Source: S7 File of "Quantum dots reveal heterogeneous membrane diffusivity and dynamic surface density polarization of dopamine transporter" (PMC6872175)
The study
The authors attach single fluorescent quantum dots (Qdots) to membrane proteins, chiefly the dopamine transporter, on living cultured cells and track how the proteins move and where they lie on the surface.

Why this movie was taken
It shows a comparison protein, the D2 dopamine receptor, a partner of the transporter, to test whether the Qdot labelling itself shapes the distribution seen. Live HEK-293T cells express the receptor with an extracellular HA tag. By the caption, they were labelled with biotinylated anti-HA Fab (0.2 µg/mL, 10 min), then streptavidin Qdots emitting at 605 nm (0.1 nM, 5 min); one figure legend orders the two labelling methods differently, so the label is slightly uncertain. White spots are Qdots marking surface receptors; Qdots can blink. There is no separate cell marker. Single panel, spinning disk confocal, at the cell-coverslip interface, 33 Hz for 1 min; the printed clock runs from 00:00 to 00:59. Scale bar 10 µm.

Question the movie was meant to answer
Where on the cell surface are the labelled receptors found, and how do they move over one minute?

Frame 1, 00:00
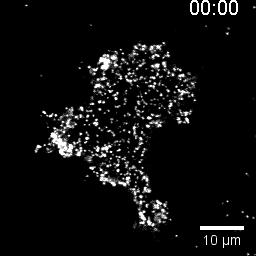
The D2 receptor is a seven-helix, Gi/o-coupled dopamine receptor that spans the plasma membrane and can drift sideways within it. HEK-293T cells do not rely on it naturally, so here it is an expressed guest whose position depends on membrane shape, the cortical actin beneath, binding partners and endocytosis. Its HA tag faces outward and the Qdots were added to living cells, so they report mainly receptors that were at the surface during labelling. The movie probes whether these receptors spread over the membrane or gather at particular sites, and whether they roam or stay confined.

At the start, receptors occupy the whole adherent footprint, including its interior, as many separate spots. They are unevenly packed: dense patches lie along parts of the margin, on short projections and in the swollen end of a narrow extension, while the central membrane is sparser. The patches could be true receptor enrichment, or ruffled or folded membrane stacking more surface into the optical section; without a membrane marker these cannot be separated, nor can one cell be told from several in contact. The few spots beyond the footprint are probably Qdots stuck to glass, so most labelling is cell-associated. Mobility cannot be judged yet from a single frame.

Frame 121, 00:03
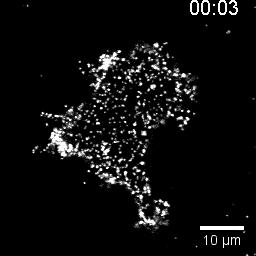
Within three seconds most labelled receptors reshuffle across the basal membrane while the cell's outline barely changes, but not all of them move. Lateral diffusion is the likeliest main cause, with blinking adding some apparent turnover. Followed between closely spaced images, spots here spread at roughly 0.06 µm²/s, near the 0.07-0.12 µm²/s reported for Qdot-tagged long-form D2 receptor in the same cell type [PMC8401772]. That carries a receptor nearly 1 µm in this time, about the spacing between neighbours, so individual paths cannot be followed across the gap.

Against this moving background about fifty small interior sites stay occupied for most of the interval, many of them in the neck of the extension. Receptors are probably held there, though Qdots caught between cell and glass would look alike.

The dense marginal patches stay in place even as their internal pattern changes. They could be sites that hold receptors while exchanging some with their surroundings, or folded membrane that carries more of them. Receptors in the swollen tip lie around a hollow next to the neck that is sparse throughout.

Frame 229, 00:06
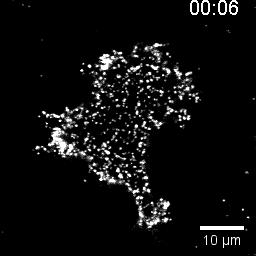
Labelled D2 receptors keep exchanging places across the basal membrane while their large-scale distribution holds. Most interior spots rearrange again, but about fifty small sites keep their spot, and the two densest marginal patches and the rows along the thin projections remain. Density in the patches outlasts any particular spot pattern, which fits mobile receptors moving through sites that retain them or simply offer more folded membrane; it does not show that the same receptors stay there.

In the swollen tip, receptors still leave the hollow beside the neck mostly empty, at about a quarter of the tip's average signal. Three further seconds of diffusion should have filled so small a space, so its membrane is probably raised out of the optical section, or receptors rarely enter it. A narrow, receptor-poor strip likewise persists in the upper interior despite the reshuffling around it. It may be membrane lifted from focus, a cell-cell boundary, or a region receptors rarely enter.

The spots outside the cell are not uniform: a few stay fixed, but most fade, appear or shift, probably through blinking or loose attachment. No net inward or outward flow of receptors is evident.

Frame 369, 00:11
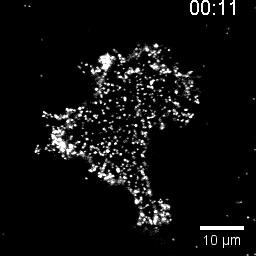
Labelled D2 receptors keep mixing across the basal membrane for another five seconds, while the cell's outline and the broad density map stay nearly the same. Most interior spots turn over again, with no wave or shared direction, as expected for independent lateral diffusion plus some blinking. A few off-cell spots stay fixed throughout, so drift is not the cause.

The receptor-poor strip in the upper interior now admits a few spots, so receptors can probably enter it, yet it holds well under half the signal of neighbouring membrane. The row of spots beside it is not a passing alignment: several of its members are fixed sites, each keeping a spot in place while mobile receptors pass around them. A line of retention points along a sparse strip could mark a stretch of cortex or adhesion, but nothing here reports either.

Both densest marginal patches hold their positions. The upper one looks more compact, but crowded Qdots cannot be counted, so this need not mean recruitment. Receptors in the swollen tip partly fill the hollow beside the neck, then thin there again. Patch positions thus outlast local receptor arrangements, whether through retention or membrane folding.

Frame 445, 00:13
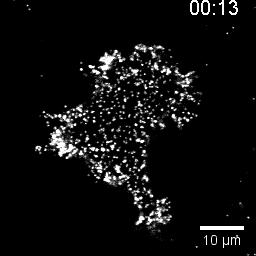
Labelled D2 receptors keep diffusing through the basal membrane, but not all of them are equally mobile. Most interior spots change position or vanish within fractions of a second, while about 65 small sites hold a spot through most of the interval. The largest is a bright, irregular spot in the lower interior, near the start of the extension, which holds its place as its neighbours turn over. Such sites may be receptors held together, perhaps at actin-anchored points or forming endocytic pits, or Qdots caught beneath the cell. No internalisation is visible.

Receptors in the row beside the receptor-poor strip mostly keep their sites; mobile spots between them come and go, which makes the row look looser. By contrast, a chain of spots in the lower interior forms and breaks into separate spots within about a second, probably a chance alignment, not a track.

The upper marginal patch loosens again, so its earlier compactness was a fluctuation. Both dense patches and the projections remain populated, so local mixing has not evened out the density.

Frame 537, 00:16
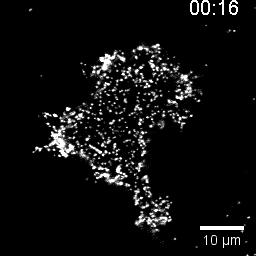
D2 receptors keep diffusing across the basal membrane without evening out. Most interior spots turn over within half a second, while the two densest marginal patches hold. The bright, irregular spot near the start of the extension also stays throughout, changing shape slightly, so its immobility is lasting rather than a chance overlap. Whether it is tethered receptors or a stuck Qdot aggregate is still open.

Some local accumulations are shorter-lived. Spots along the concave margin below the upper lobe gather into a bright cluster for about a second, then loosen. A nearby marginal cluster instead turns dim and diffuse, perhaps as membrane leaves focus or Qdots blink. In the lower interior, a broken row closes into a straight streak about 3 µm long over the last quarter second. It keeps its line across successive images, so it is not one receptor racing along during an exposure; receptors crowded on a brief fold are likelier, though chance alignment remains possible.

Receptors on the left projection now form a nearly continuous line to the dense patch, suggesting that its membrane is continuous with the patch.

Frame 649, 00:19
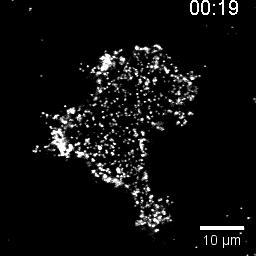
Labelled D2 receptors keep diffusing through the basal membrane, and the brief structures they form dissolve while the density map holds. The straight streak in the lower interior is gone within about half a second, and a shorter one appears briefly in the right side of the upper lobe, as expected for short-lived alignments or folds rather than a lasting fibre.

Receptors along the outer right margin of that lobe stay drawn into a dense arc for a second or more, then scatter into separate spots. This edge therefore holds receptors less steadily than the two marginal patches, or its membrane folds only briefly. Beyond its upper end, receptors begin to mark a thin finger reaching outward, and a lone spot lies farther out. They probably lie on fine projections, but whether these are growing or settling into focus cannot be told. Another small group brightens just beyond the swollen tip.

The faint, hazy cluster at the concave margin is still there, so it is probably membrane partly out of focus rather than blinking Qdots. The bright, irregular spot near the start of the extension remains fixed. Receptors on the left projection break into separate groups again, so their nearly continuous line was momentary, although the tip stays populated.

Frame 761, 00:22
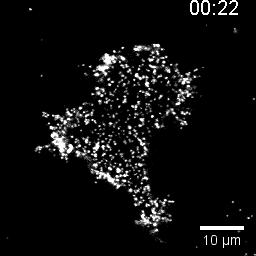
Labelled D2 receptors keep mixing through the basal membrane while the cell's margin and both dense patches hold, so another three seconds of diffusion still does not level the density. Interior spots turn over within half a second, yet the bright spot near the start of the extension stays put, adding to the case for a tether or a stuck aggregate.

The hazy cluster at the concave margin changes shape and ends with sharper spots, so its membrane probably shifts slightly relative to focus, though Qdot turnover could contribute. Beside it, receptors form an elongated group along the edge that lasts about a second, longer than most interior alignments. Receptors on the lower-left margin also merge into a nearly continuous band by the end, perhaps by crowding along a fold.

Receptors again link the left projection's tip to its base, supporting continuous membrane. A faint strand extends beyond the swollen tip, possibly a thin membrane fibre coming into focus rather than new growth.

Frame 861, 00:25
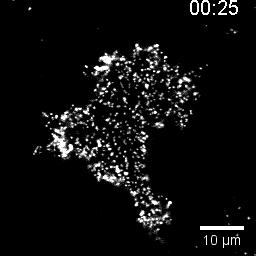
Labelled D2 receptors keep diffusing through most of the basal membrane, past a large set of sites that hold their spots. More than seventy interior sites are occupied through most of the interval, including the bright one near the start of the extension, several small ones in the upper lobe and many in the neck. Almost no such sites lie on the bare glass outside, so stray Qdots stuck at random explain them poorly. A cortical or endocytic tether is likelier, though receptors' Qdots caught between cell and glass remain possible; identical sites do not prove identical receptors. The receptor-poor strip in the upper interior largely survives the mixing, so some membrane may be lifted from focus or rarely entered.

The cluster at the concave margin and both dense patches remain, whereas the lower-left band breaks into clumps. Receptors bridge the left projection fully about midway, then separate again as its tip shifts slightly, as a flexible filopodium might. The strand beyond the swollen tip is still faintly visible, favouring a real fibre.

Faint streaks about 2 µm long appear in the interior only at the end. They look smoother than rows of spots, so brief membrane folds are as plausible as chance alignment.

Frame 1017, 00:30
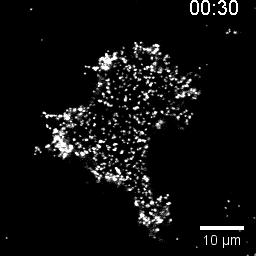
D2 receptors have now diffused for half a minute without flattening the density map, which narrows the explanation. At the roughly 0.06 µm²/s seen here, a free receptor would stray nearly 3 µm in 30 s, comparable to the width of the dense patches, so a chance excess should have largely spread out. Retention or folded membrane must therefore keep renewing them, although their label includes too many receptors to follow exchange directly. The upper patch does reshape, losing its lower arm and rounding up without leaving its site.

The smooth interior streaks vanish within about a second, so they were passing alignments or folds. In contrast, the spot near the start of the extension and dozens of small interior sites remain. The concave-margin cluster splits, dims and brightens in place, supporting a small membrane structure near the edge of focus. Along the outer right margin, the brightest grouping moves from one site to another, so receptors gather there only briefly, while a row of spots continues to mark the thin projection beyond its upper end.

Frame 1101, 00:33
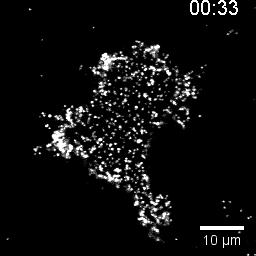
D2 receptors keep mixing across the basal membrane, but the upper marginal patch now hints at what holds its density. Receptors beside the patch form a smooth line about 3 µm long, running from it just inside the cell margin. A shorter version appears early and breaks up, then the line returns and lasts about a second, longer than most interior streaks. A ruffle, or a thin projection lying against the cell, would explain a recurring line joined to the patch. This modestly favours folded membrane, although retention could act there too.

The projection on the patch's outer side fills into a row, then loses most of its spots, probably as it lifts from focus or Qdots blink. In the small lobe at the lower corner of the right margin, receptors crowd the rim and leave the middle about half as bright, most clearly as a loop at the end. The pattern lasts through the interval on average, so the lobe's centre is probably raised slightly from the coverslip.

The cluster at the concave margin dims, then ends elongated along the edge. The bright spot near the start of the extension stays fixed.

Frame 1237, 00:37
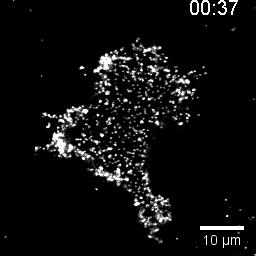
Labelled D2 receptors keep turning over in the interior while dozens of fixed sites and both dense marginal patches hold, so mixing still does not level the density. The smooth line joined to the upper patch is there again at the end, in nearly the same place. A structure recurring at one site fits a ruffle or thin projection better than chance alignment, although continuity in between is unclear.

On that patch's outer side, receptors reappear along the projection that had lost its spots, so it probably had not retracted. Below it, a faint strand leaves the upper lobe's left margin and stays for about two seconds, perhaps a fine membrane fibre near the edge of focus.

In the swollen tip, receptors repeatedly outline receptor-poor gaps, as curved membrane rising out of focus could make them do. The small lobe at the right margin's lower corner behaves alike: its loop breaks into separate spots and re-forms, while its middle stays sparser than its rim.

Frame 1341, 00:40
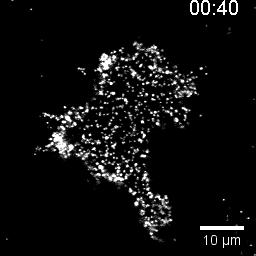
Labelled D2 receptors keep mixing in the interior without draining either dense marginal patch, and the lower-left one shows a sharp local contrast. Just inside it, a small receptor-poor pocket stays largely empty for the whole three seconds while spots around it turn over. Free diffusion should fill so small a gap quickly, so this membrane probably arches out of focus beside a fold, although a region receptors rarely enter remains possible.

The line joined to the upper patch breaks up early and has not re-formed by the end, which still allows a moving ruffle. On the patch's outer side, receptors thin out where the old projection joined the cell, leaving its outer spots apart from the margin. The membrane between them has probably drawn back or lifted, with the outer part still attached. Receptors in the swollen tip form a clear ring around 00:38, then spread more evenly across it, so its hollow recurs but does not exclude them.

A ring of spots about 2 µm wide in the interior is momentary, probably chance. The bright spot near the start of the extension stays fixed.

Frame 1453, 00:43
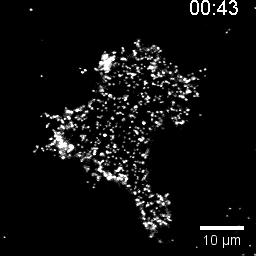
Labelled D2 receptors keep mixing in the interior while both dense marginal patches hold, and their density now fluctuates most clearly along the lower-left margin. There, receptors join into a bright, nearly continuous band that keeps its course for over a second while its details change. A similar band formed and broke up earlier, so this edge probably folds or crowds receptors repeatedly without holding them steadily. No flow of receptors toward it is apparent.

In the upper interior, near the earlier receptor-poor strip, a small gap opens and lasts about a second to the end. Its return fits membrane lifting slightly from focus better than a permanent barrier.

The pocket inside the lower-left patch stays mostly empty, though spots crowd its upper edge. The line joined to the upper patch does not clearly return, while the strand beyond the swollen tip ends as separate spots along roughly the same course. The slow spot near the start of the extension remains, still compatible with a tether or stuck aggregate.

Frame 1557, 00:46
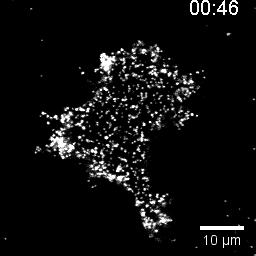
Labelled D2 receptors keep diffusing through the interior without draining either dense marginal patch, but the swollen tip begins to change shape. Its outer margin empties between an upper arm and a brighter lower lobe, so the gap there opens toward the outside instead of being ringed by spots. The membrane has probably drawn back or lifted from the glass between two attached corners. A smaller gap nearer the neck is still ringed.

The upper patch stays compact, while the lower-left one loosens into a broader group with more distinct spots at its edges, so receptors there can rearrange even though the site lasts. The upper-interior gap beside the dense patch stays sparse for roughly two seconds, then fills with small, faint spots, which argues against a permanent barrier.

Along the outer right margin, receptors briefly form an arc about halfway through, then outline a small ring at the end; neither lasts long enough to identify a membrane structure. The bright band on the lower-left margin breaks up, leaving its inner end densest. The slow spot near the start of the extension stays in place, as does a bright one in the central interior.

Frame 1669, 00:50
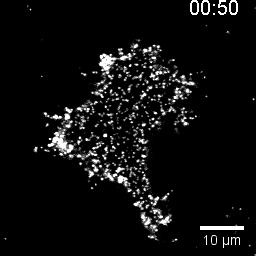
Labelled D2 receptors keep diffusing through the interior without draining either dense marginal patch, while the cell's edge is remodelled in two places. In the swollen tip the outer middle stays nearly empty, and by the end receptors trace a thin finger outward from its upper corner. A finger left beside a receding edge looks like a retraction fibre, though an active filopodium is possible.

On the upper margin, receptors bridge outward from the patch by about 00:49 and fill more of the notch between patch and upper lobe, where the signal clearly rises. Membrane has probably advanced or settled into the notch there; a ruffle folding onto the glass would look similar.

The small ring on the outer right margin breaks up within about half a second, and a row near that margin around 00:48 also scatters, so both were probably chance groupings. In the central interior, the bright spot holds nearly still for the whole interval while mobile neighbours turn over. It is another slow or tethered receptor site, like the spot near the start of the extension.

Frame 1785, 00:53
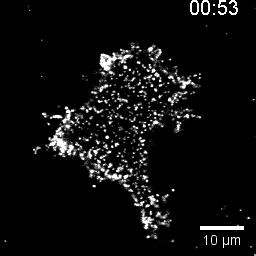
Labelled D2 receptors keep mixing across the interior without draining either dense marginal patch, and they now mark several thin fingers at the cell's edge. At the swollen tip, spots sit along a finger about 3 µm long that points outward from the upper corner, while the margin below it stays withdrawn. At the right margin's lower corner, a row joins the lobe to an outer spot that has lain off this edge for many seconds, so this finger was probably there already and only now carries enough Qdots to trace. A short stub sharpens beside it.

Receptors go on filling the notch between the upper patch and the upper lobe, so the earlier line there is becoming a broad, lasting band of membrane.

The bright spot in the central interior lasts the whole interval, creeping only about half a micrometre while its neighbours scatter. A slow or confined site is therefore likelier than chance overlap, though receptor tether and Qdot aggregate remain unresolved. On the lower-left margin, receptors rejoin into a band within half a second and partly loosen by the end, again accumulating unsteadily.

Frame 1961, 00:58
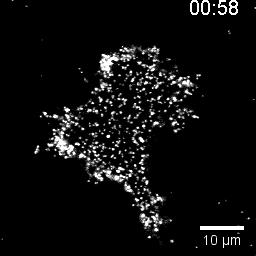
Labelled D2 receptors near the end of the minute still mix through the interior, with both dense marginal patches in place and dozens of slow sites among the mobile spots. The bright spot in the central interior has stayed within about half a micrometre for another five seconds while its neighbours turned over. A tether, a confined endocytic site or a Qdot aggregate on glass all remain possible.

The swollen tip shrinks further. Its lower lobe dims and pulls in, and the finger at its upper corner fades, while one spot at the old outer corner keeps its place, probably a point still attached to the glass. In the same seconds receptors keep gathering in the notch beside the upper patch, so the cell loses footprint at one end and gains it at another.

The finger at the right margin's lower corner breaks into separate spots and is traced again, so it persists; the stub beside it may have been crowding. Interior streaks near 00:55 vanish within a second and are probably chance alignments.

Overall, receptors occupy the whole basal surface but concentrate at margins and projections without visible net flow. Folded membrane or retention could sustain this; a membrane marker would be needed to decide.

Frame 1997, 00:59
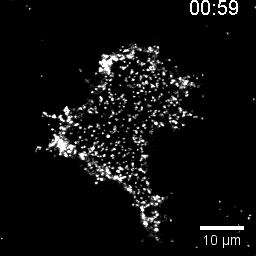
Labelled D2 receptors spend the last second much as they spent the minute: most interior spots turn over while both dense marginal patches and dozens of small sites stay. One second is too short for diffusion to test the density map again, but it does separate fast from slow sites. The bright spot in the central interior does not measurably move, and the one near the start of the extension also remains, so slow sites persist to the end. Receptor tether or Qdot aggregate on glass is still undecided.

The small loop near the waist keeps its place for about a second, losing its brightest spot but leaving a fainter cluster. It lies beside long-lived sites, so a retaining site or small fold is likelier than chance. Receptors still fill the band between the upper patch and the upper lobe. The swollen tip has lost most of its outer half: a narrow remnant continues from the neck, with one isolated spot left at the former corner. Its membrane has probably retracted from the glass, leaving an attachment point, although lifting out of focus cannot be excluded.

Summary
The D2 receptor sits in the plasma membrane of HEK-293T cells and drifts sideways, so its surface distribution reflects diffusion, membrane shape and anything that holds it. Here the Qdots report receptors labelled at the surface of living cells. At 00:00 receptors cover the whole adherent footprint, densest in two marginal patches, on short projections and in the swollen end of an extension; on average the band 1-3 µm inside the edge is about twice as bright as the deep interior. Through the minute most interior spots rearrange within fractions of a second, at roughly 0.06 µm²/s, as expected for independent diffusion plus some blinking, with no visible net flow or internalisation. A large minority does not move: about a hundred small sites outside the dense patches, many of them in the neck of the extension, hold a spot for more than half of the minute. Both dense patches outlast the mixing from 00:00 to 00:59. The edge is slowly remodelled: thin fingers are traced on the right margin from about 00:18, the swollen tip draws back from about 00:45 leaving a finger and an attached spot, and receptors fill the notch beside the upper patch over the same seconds. Retention or folded membrane probably sustains the patches.

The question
The movie answers this partly. Location is fairly clear: labelled receptors occupy the whole visible basal surface, with higher spot density at parts of the margin and on projections, as at 00:00, 00:30 and 00:59. Whether that is true enrichment stays open, because there is no membrane marker and only one optical section was imaged. For movement, most receptors diffuse, close to the 0.07-0.12 µm²/s reported for Qdot-tagged long-form D2 receptor in these cells [PMC8401772], while roughly a fifth of interior spots at any time sit on persistent sites, and about half in the neck. Crowding makes long tracks unreliable, so the rate is approximate. In the study's wild-type transporter movie in HEK-293 cells, Qdots line edges and radiating projections and leave the interior nearly bare, whereas receptors here fill the interior. That argues against Qdots alone forcing an edge pattern, but the label and perhaps the focal plane differ.

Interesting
1. Two marginal patches keep their sites for 59 s beside mobile receptors. They could be ruffles carrying extra membrane, or sites that retain receptors. Persistence is certain, the cause is not. A co-imaged membrane dye would allow receptor-to-membrane ratios, and photobleaching a conventional fluorescent label would measure exchange.

2. Dozens of interior sites hold spots amid fast neighbours. They are far denser under the cell than on bare glass, and they rarely go dark although off-cell spots blink often, so many probably hold several Qdots or are refilled. Actin tethers, endocytic pits and Qdots trapped between cell and glass all fit; I am sure they are fixed and unsure why. Sparser labelling, a clathrin marker, actin disruption and cells lacking the tagged receptor would separate these.

3. The swollen tip first surrounds a receptor-poor hollow (00:03 to 00:15), then from about 00:45 loses its outer margin and ends as a narrow remnant with an isolated corner spot. Retraction between attached points is my moderate-confidence reading; lifting from the coverslip is the alternative. Fast z-stacks or TIRF with a membrane dye and an adhesion marker would decide.

